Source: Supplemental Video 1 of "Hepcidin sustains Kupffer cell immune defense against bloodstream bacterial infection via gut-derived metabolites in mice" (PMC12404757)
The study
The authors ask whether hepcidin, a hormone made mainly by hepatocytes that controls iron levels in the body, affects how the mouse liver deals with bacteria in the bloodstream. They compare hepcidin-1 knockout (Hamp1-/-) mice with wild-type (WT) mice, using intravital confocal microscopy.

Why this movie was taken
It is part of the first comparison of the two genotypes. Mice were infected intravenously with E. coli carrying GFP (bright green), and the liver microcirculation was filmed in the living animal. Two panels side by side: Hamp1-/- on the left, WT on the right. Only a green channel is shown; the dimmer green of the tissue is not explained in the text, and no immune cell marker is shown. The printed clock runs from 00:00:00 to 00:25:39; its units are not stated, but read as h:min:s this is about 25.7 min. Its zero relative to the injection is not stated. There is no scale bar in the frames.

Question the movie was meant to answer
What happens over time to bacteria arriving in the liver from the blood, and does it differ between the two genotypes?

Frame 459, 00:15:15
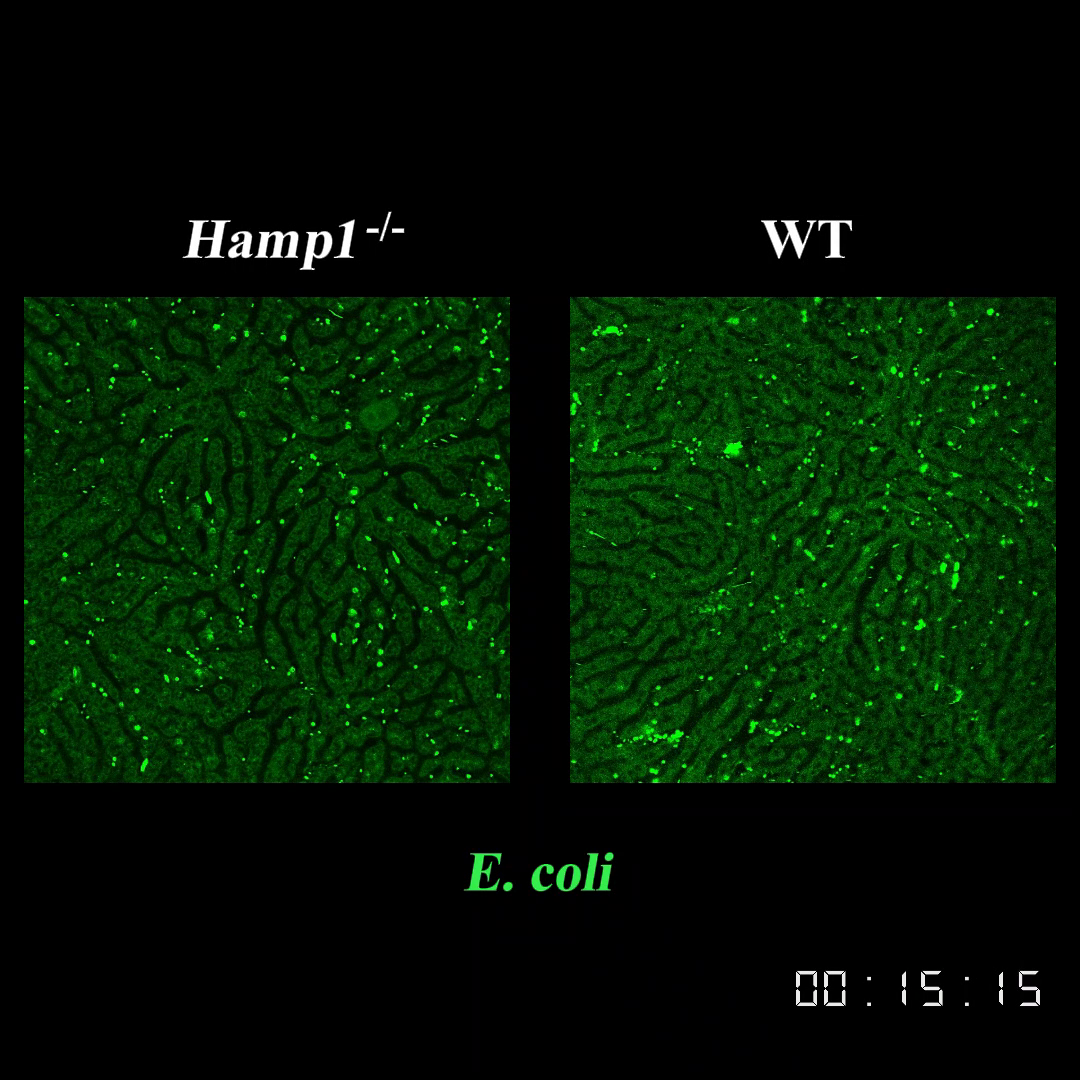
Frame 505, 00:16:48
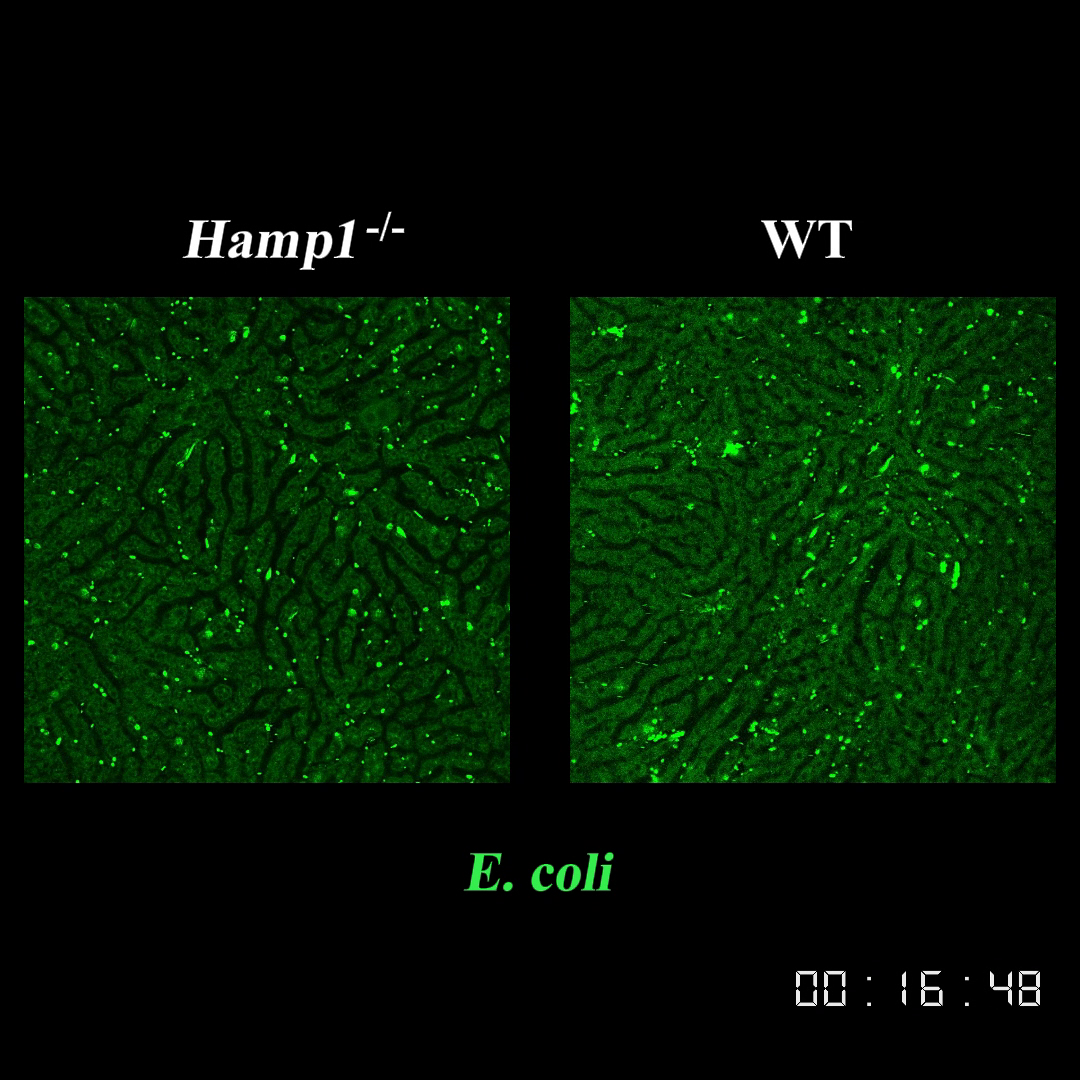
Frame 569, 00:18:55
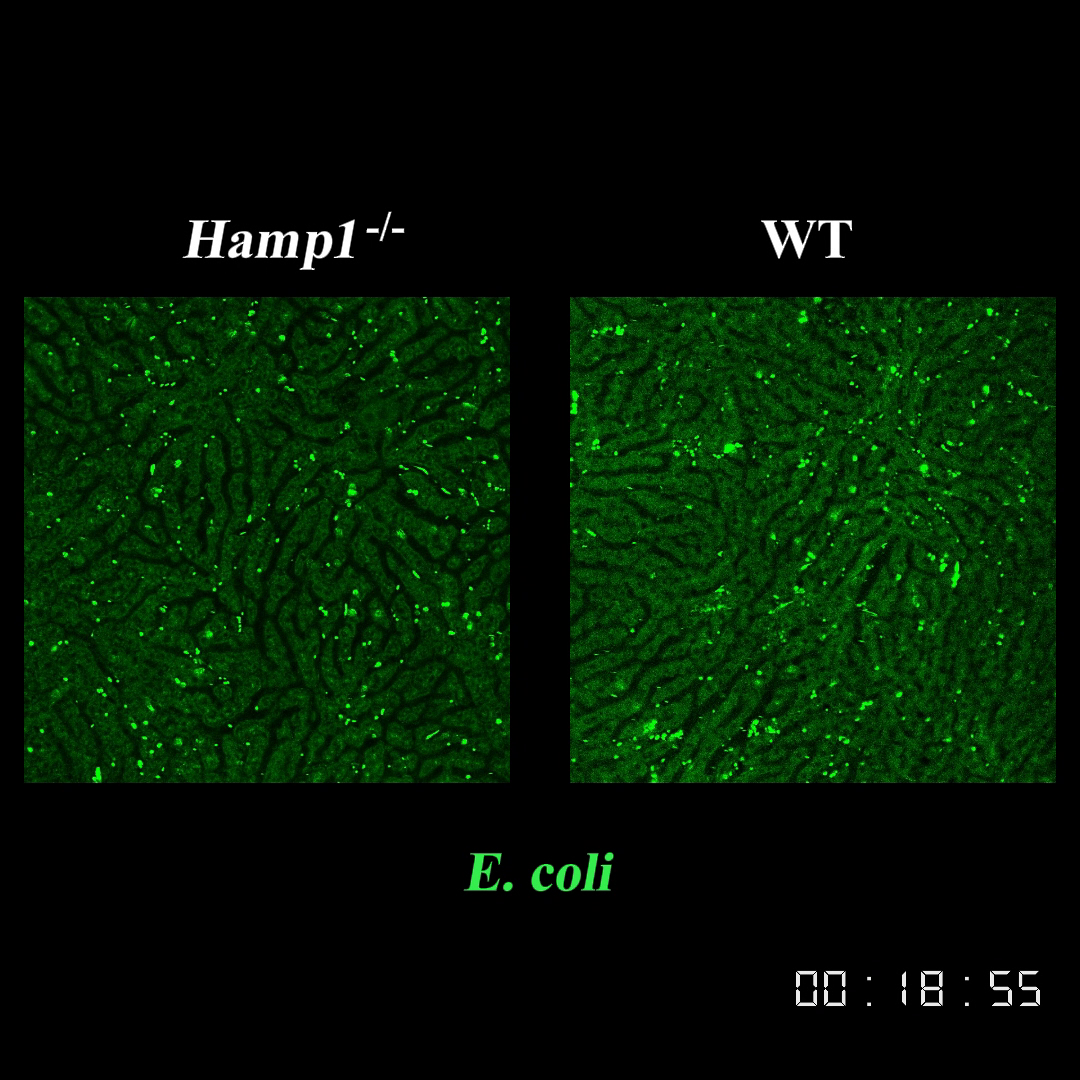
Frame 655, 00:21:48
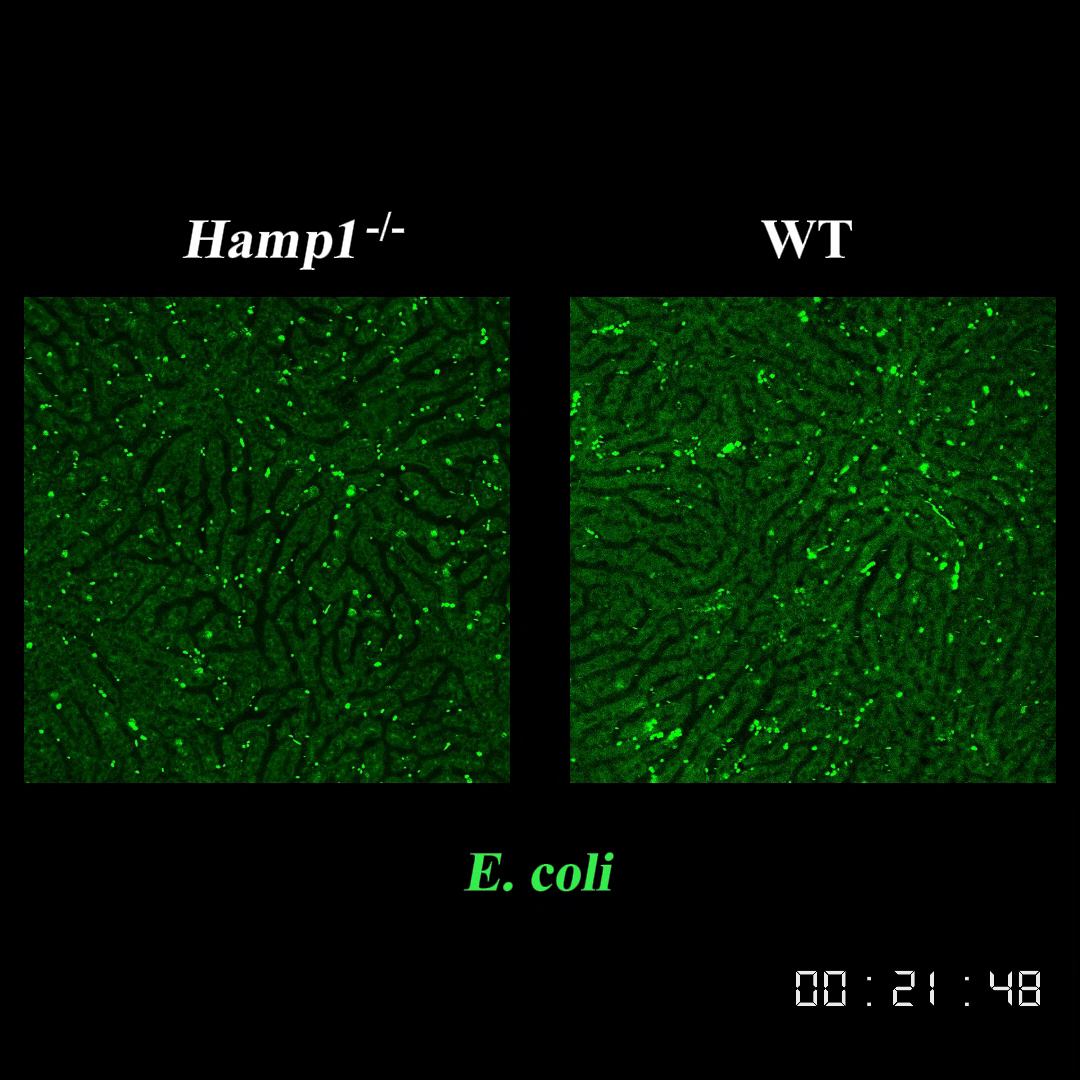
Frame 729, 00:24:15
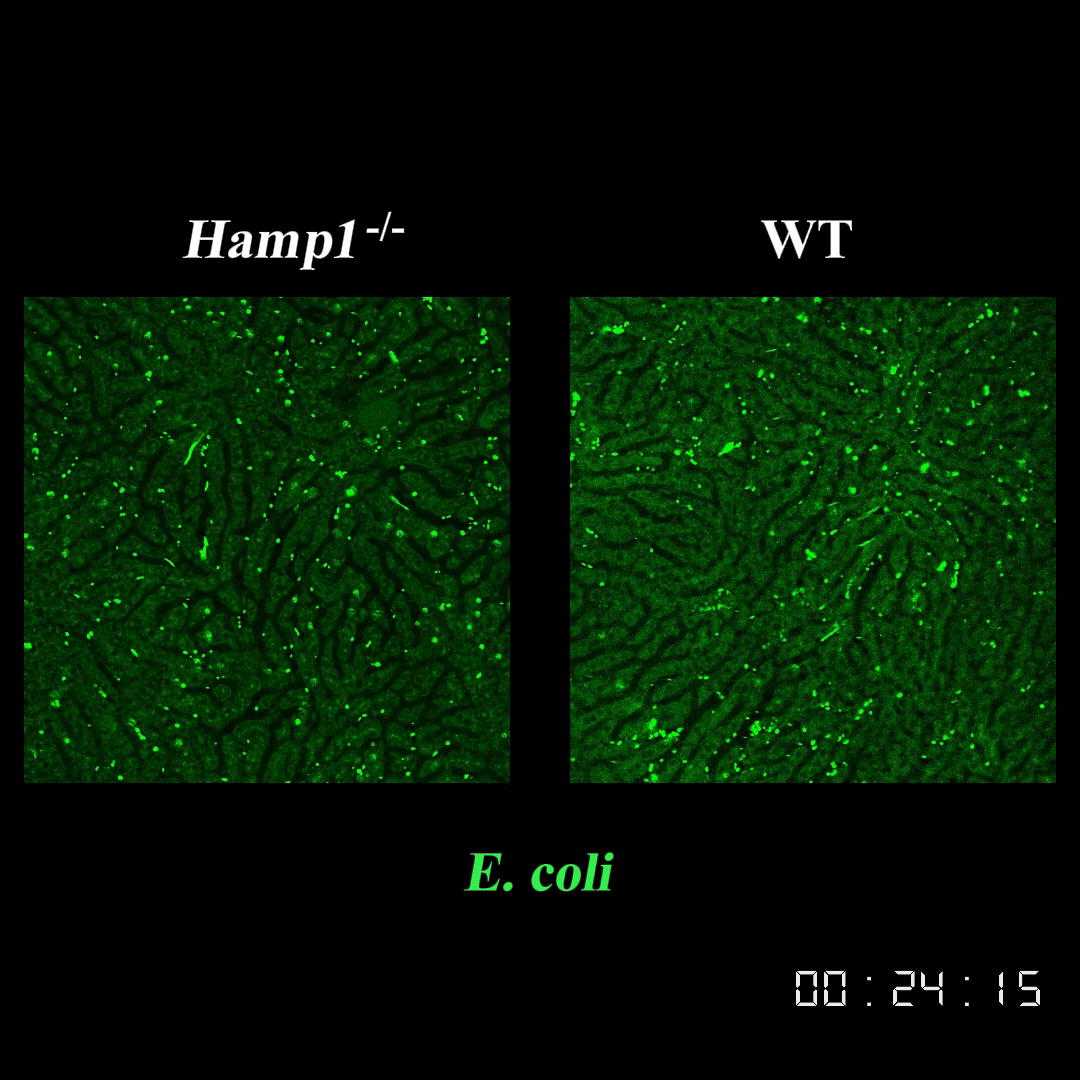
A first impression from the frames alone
A sharp bacterial deposit gives way to a lasting diffuse GFP haze, a possible sign of bacterial breakdown. Seen: the compact body is sharp and bright through about frame 441, is reduced by frames 485-505, and a diffuse patch is evident at or just beside its place from about frame 505. The haze is still visible at frames 617, 705, 727 and 771, while the rod-like group nearby remains sharp. Inference: soluble GFP released from broken bacteria inside a phagocyte would spread like this, which would be the movie's best candidate for killing. Against it: GFP is often quenched in acid phagosomes, the haze is slightly offset from the old body, and fainter spots were already nearby, so it may be a separate out-of-plane object exposed when the compact one left.

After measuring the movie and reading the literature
Bacterial clump shrinks beside an older, separate blur
One bright clump of bacteria in a normal mouse liver does shrink, but the soft green patch credited to its break-up lies across a dark gap and was already building minutes earlier, so it is more likely a separate deposit than spilled contents, although no test here can settle that.

What cannot be tested comes first. This movie has one colour, one plane and no cell marker, so it cannot show the depth of the soft patch, which cell holds it, or whether any bacterium died. What follows concerns one clump in one wild-type mouse.

Seen: a sharp clump of E. coli-GFP grows until about frame 240, declines from about 380 and falls steeply at frames 470-506, from about 11,200 to 4,200 units. A sharp remnant survives. A softer-edged patch nearby is brighter at the end, while the neighbouring rod stays sharp and the tissue is steady.

The sequence does not fit simple breakdown. The patch is visible from about frame 250, while the clump is bright. About half or more of its final rise was present at frames 400-466, before the steep loss. It lies 26 pixels away, beyond a gap that stays dark, and goes on brightening after the clump is spent. Its rise near frame 500 coincides with the loss, but rises of similar size occur near frames 80, 200, 400 and 680.

A matched test was then run on every durable clump loss found. Nearby haze gain exceeded 95% of random places in 1 of 6 wild-type losses, 2 of 9 knockout losses and 0 of 4 in the wild-type panel of Video 2. So losing a clump is not generally followed by haze. The single wild-type hit, however, is this very site, ranking above 98% of random places and 95% of clumps that persisted. That counts against me and withdraws an earlier comparison that made it look ordinary. The site was picked because haze was noticed there, so a high rank is partly expected.

In Video 2, 18 soft patches were measured; 16 had sharp bacteria within 30 pixels, and in 13 of these the sharp signal ended at half its maximum or more. In three it fell further, and in one the haze rose meanwhile. Soft patches therefore usually do not need a vanished clump, though exceptions exist.

Inferred: a separate dim or out-of-plane deposit beside a shrinking clump is most likely (about 65%). Movement within one cell (15%) and GFP release by lysis (10%) remain open.

Neither the paper's text passages nor Figures 1, 2, S1, S2 and S6 report it. The nearest opened paper describes Kupffer cells nearly filled with GFP after heavy uptake. Nothing new is established.

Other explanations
1. Material moved from body to haze within one elongated Kupffer cell: about 15%. For: high local rank, step near frame 500, a column towards the haze at frames ~240-310. Against: that column precedes the steep loss by about 170 frames; no bridge at the loss. No cell label.
2. Fluorescent GFP released by bacterial lysis (first reader): about 10%. For: softer edge, high local rank, coincident step. Against: prior presence, dark gap, continued rise after the body is spent, 5 of 6 other WT losses without haze above the 95% level. Correctly: 5 of the 6 WT losses, all those other than this one, fail it.
3. Haze uncovered by departure of the body: about 2%. They do not overlap and are seen together.
4. Global defocus, gain or bleaching: about 2%; controls flat.
5. Local autofluorescence change: about 2%; nearby tissue steady (49-51 and 56-58).
Remaining about 4%: none of these.

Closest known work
Nearest: PMC10104906 (opened, passages): intravital imaging of sfGFP E. coli in mouse Kupffer cells; at the highest dose GFP nearly filled the cell body and individual bacteria could not be told apart. Same: a filled GFP patch in liver. Differs: attributed to many engulfed bacteria, with cell label and high dose; no clump-to-haze sequence in the passages read.
PMC8545105 (opened, passages): Dictyostelium; killing read as extinction of bacterial fluorescence, the opposite readout to a lasting haze.
PMC7673391 (opened, passages): liver intravital imaging of S. aureus capture, acidification and ROS; no GFP dispersal seen in the passages.
PMC7886984 (not opened, abstract only): bacteriolytic activity at acid pH in Dictyostelium.
Left as new: nothing established; only one ambiguous site.

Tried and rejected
My first body-loss test had repeated sites and an unmatched random comparison; it made the haze gain here look ordinary (0.97, between the 75th and 90th percentile). The matched test replaces it and shows the gain here is high, so that earlier argument is withdrawn; what remains is that the other losses lack it. Focus, gain and bleaching: flat. Panel-wide haze search: also detects new sharp bodies and tissue brightening in the knockout, so not used as a haze count. Kupffer-label overlap of Video 2 patches: 0-0.67 per patch against 0.12 overall, mixed, does not decide depth. First crops missed the body.
The random-place test has limits: few losses, one animal per panel, and this site was chosen because haze was noticed there.

